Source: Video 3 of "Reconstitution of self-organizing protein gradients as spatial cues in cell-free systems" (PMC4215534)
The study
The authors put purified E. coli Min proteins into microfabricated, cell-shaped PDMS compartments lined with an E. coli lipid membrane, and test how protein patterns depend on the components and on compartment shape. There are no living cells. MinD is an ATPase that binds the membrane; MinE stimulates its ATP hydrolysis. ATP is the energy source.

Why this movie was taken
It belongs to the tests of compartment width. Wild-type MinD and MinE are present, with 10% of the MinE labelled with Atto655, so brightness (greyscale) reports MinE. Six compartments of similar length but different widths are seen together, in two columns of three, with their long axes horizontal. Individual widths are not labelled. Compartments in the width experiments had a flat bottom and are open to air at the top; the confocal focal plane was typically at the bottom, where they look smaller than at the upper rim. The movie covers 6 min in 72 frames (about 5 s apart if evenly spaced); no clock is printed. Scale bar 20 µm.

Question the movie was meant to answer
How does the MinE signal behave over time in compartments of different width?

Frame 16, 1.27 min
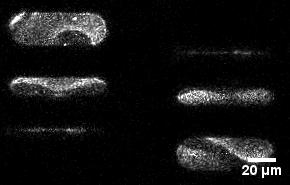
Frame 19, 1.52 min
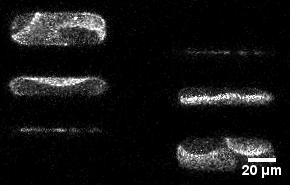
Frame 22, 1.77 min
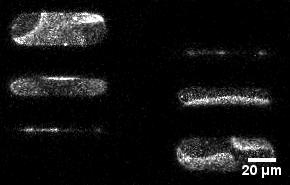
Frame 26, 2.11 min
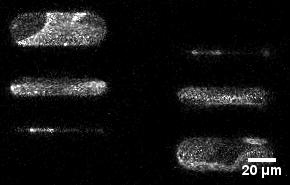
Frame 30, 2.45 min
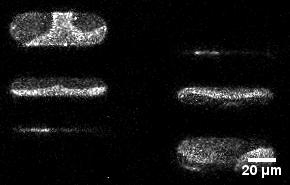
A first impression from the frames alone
The two halves of one compartment seem to run at different periods, so their relative phase drifts. Seen: in the right half, clearing from below starts near 1.18, 3.38 and 5.75 min, the dense upper-wall patch recurs at about 1.77 and 3.97 min, and the upper-right depleted area opens near 2.20 and 4.39 min, so intervals are mostly about 2.2 min. In the left half, the refilled domain with a depleted gap appears near 0.17, 2.70 and 5.0-5.2 min, and the inward-moving front near 1.52 and 4.2 min, so intervals are about 2.5-2.6 min. At 1.18 min the left domain is nearly gone as the right starts clearing; at 6.00 min the left domain is still large while the right is well into clearing. Inference: the notes' inexact repeats and their 2.2-2.5 min range may come from two weakly coupled oscillating regions in one fluid rather than one irregular cycle. The surprise is that they share membrane and buffer yet do not lock during the movie.

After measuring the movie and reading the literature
Two separate rhythms in one well not shown
In the widest artificial compartment the right end really does gain on the left for one cycle, but the left end then speeds up as its wave changes direction, and about two and a half cycles are too few to show two separate rhythms.

The record is too short for the main claim: one compartment and about two and a half cycles, and the proposed Hilbert phase test failed on it. What follows is what can be counted.

In the widest compartment of Video 3, bright Min domains shrink against the left and right ends while other fronts travel inward and meet in the middle. The reader suggested that the ends run at 2.5-2.6 and 2.2 min and drift apart. For the first interval this is right. The right end gains 0.3-0.8 min on the left in 5 of 5 upper and middle row bands, and fits to the first 46 frames give 2.54 and 2.25 min.

The difference does not last. In the upper-left end the second interval is shorter in 11 of 11 blocks that give two clean intervals (29 blocks in all), from a median of 2.54 to 1.69 min. In the 2 bands where a third left passage is seen, the right has still not cleared when the movie ends, so the lag has stopped falling. The medium-left compartment, measured the same way, has equal intervals in 20 of 20 and 17 of 17 usable blocks, so the change is not measurement noise.

The frames suggest why. The left domain ends in the upper corner in the first cycle and lower down in the second and third, while the right domain ends high in both cycles seen. A front that turns reaches fixed points early or late. This cause is inferred. It predicts longer intervals at the lower left, met in only 3 of 8 usable blocks.

Nor is a single locked clock shown. Fronts from both sides meet in the middle in 3 of 3 cycles in the upper bands, but the middle averages 2.49 min while upper-left averages 2.11, and the right third stays at 2.25-2.37 min. Local timing simply varies.

Other data are mixed. The second wide compartment has the same order (2.48 left, 2.28 right). In Video 4 the order holds in both windows in 6 of 9 compartments, but the gap reaches 0.1 min in both in only 2 of 9, about one frame, with modest match quality.

The source paper shows complex patterns and variable periods but no separate halves. The nearest paper opened, PMC8175580, already treats extended Min membranes as laterally coupled oscillators with phase gradients and chaotic fronts. What remains new is a one-cycle timing shift in one well. A recording of many more cycles would be needed to test slip.

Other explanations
1. Two weakly coupled regions with persistently different periods (about 20%). For: 5 of 5 bands in interval one; the other wide compartment has the same order; 2 of 9 Video 4 compartments differ by at least 0.1 min in both windows. Against: 11 of 11 usable upper-left blocks shorten to below the right's interval; lag did not keep falling in 2 of 2 testable bands; ordering reversed between Video 4 windows in 2 of 9. Not decidable with 2.5 cycles.
2. A fixed local difference such as membrane, depth or focal tilt (about 10%). For: both wide compartments have the slower left end early on. Against: medium compartments have equal halves; a fixed difference does not explain the left interval changing from 2.54 to 1.69. No height or membrane data.
3. Acquisition artefact (under 5%). Against: a check and steady neighbours in the same frames.

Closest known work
Nearest: PMC8175580 (Brauns 2021; passages opened). Same: extended Min membranes described as a continuum of laterally coupled oscillators, with phase gradients, chaotic fronts, coexisting pattern types and defect turbulence. Differs: flat wide closed chambers with bulk height as variable; no left/right comparison in a rod-shaped well. What is left as new is only a measured one-cycle timing shift between ends of one well.
PMC5217063 (Caspi and Dekker 2016; passages opened): oscillations, waves and single or multiple adjacent spirals in closed chambers, mostly stable; no phase slip in the passages read.
PMC4923923 (Wu 2016; passages opened): transverse and longitudinal modes and switching in shaped cells; no two-period claim in the passages read.
PMC5473585 and PMC9177070: abstracts only.

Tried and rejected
Hilbert phase per block and PCA phase per region: unusable, non-sinusoidal signals and near-zero amplitudes at the phase jumps. Automatic collision search in a check: caught the left-domain edge in upper rows; replaced by bright-run positions. Fit to the last 46 frames of the left third gave 3.36 min, a misfit. Ungated crossings contain secondary peaks. My first wording, that the ends are locked 1:1 and share one clock, was dropped: left-middle averages differ (2.11 vs 2.49 min). My first statement that Video 4 gives clear regional periods in 2 of 5 selected wells was replaced by all nine. Literature searches found no direct match, weak evidence of absence.

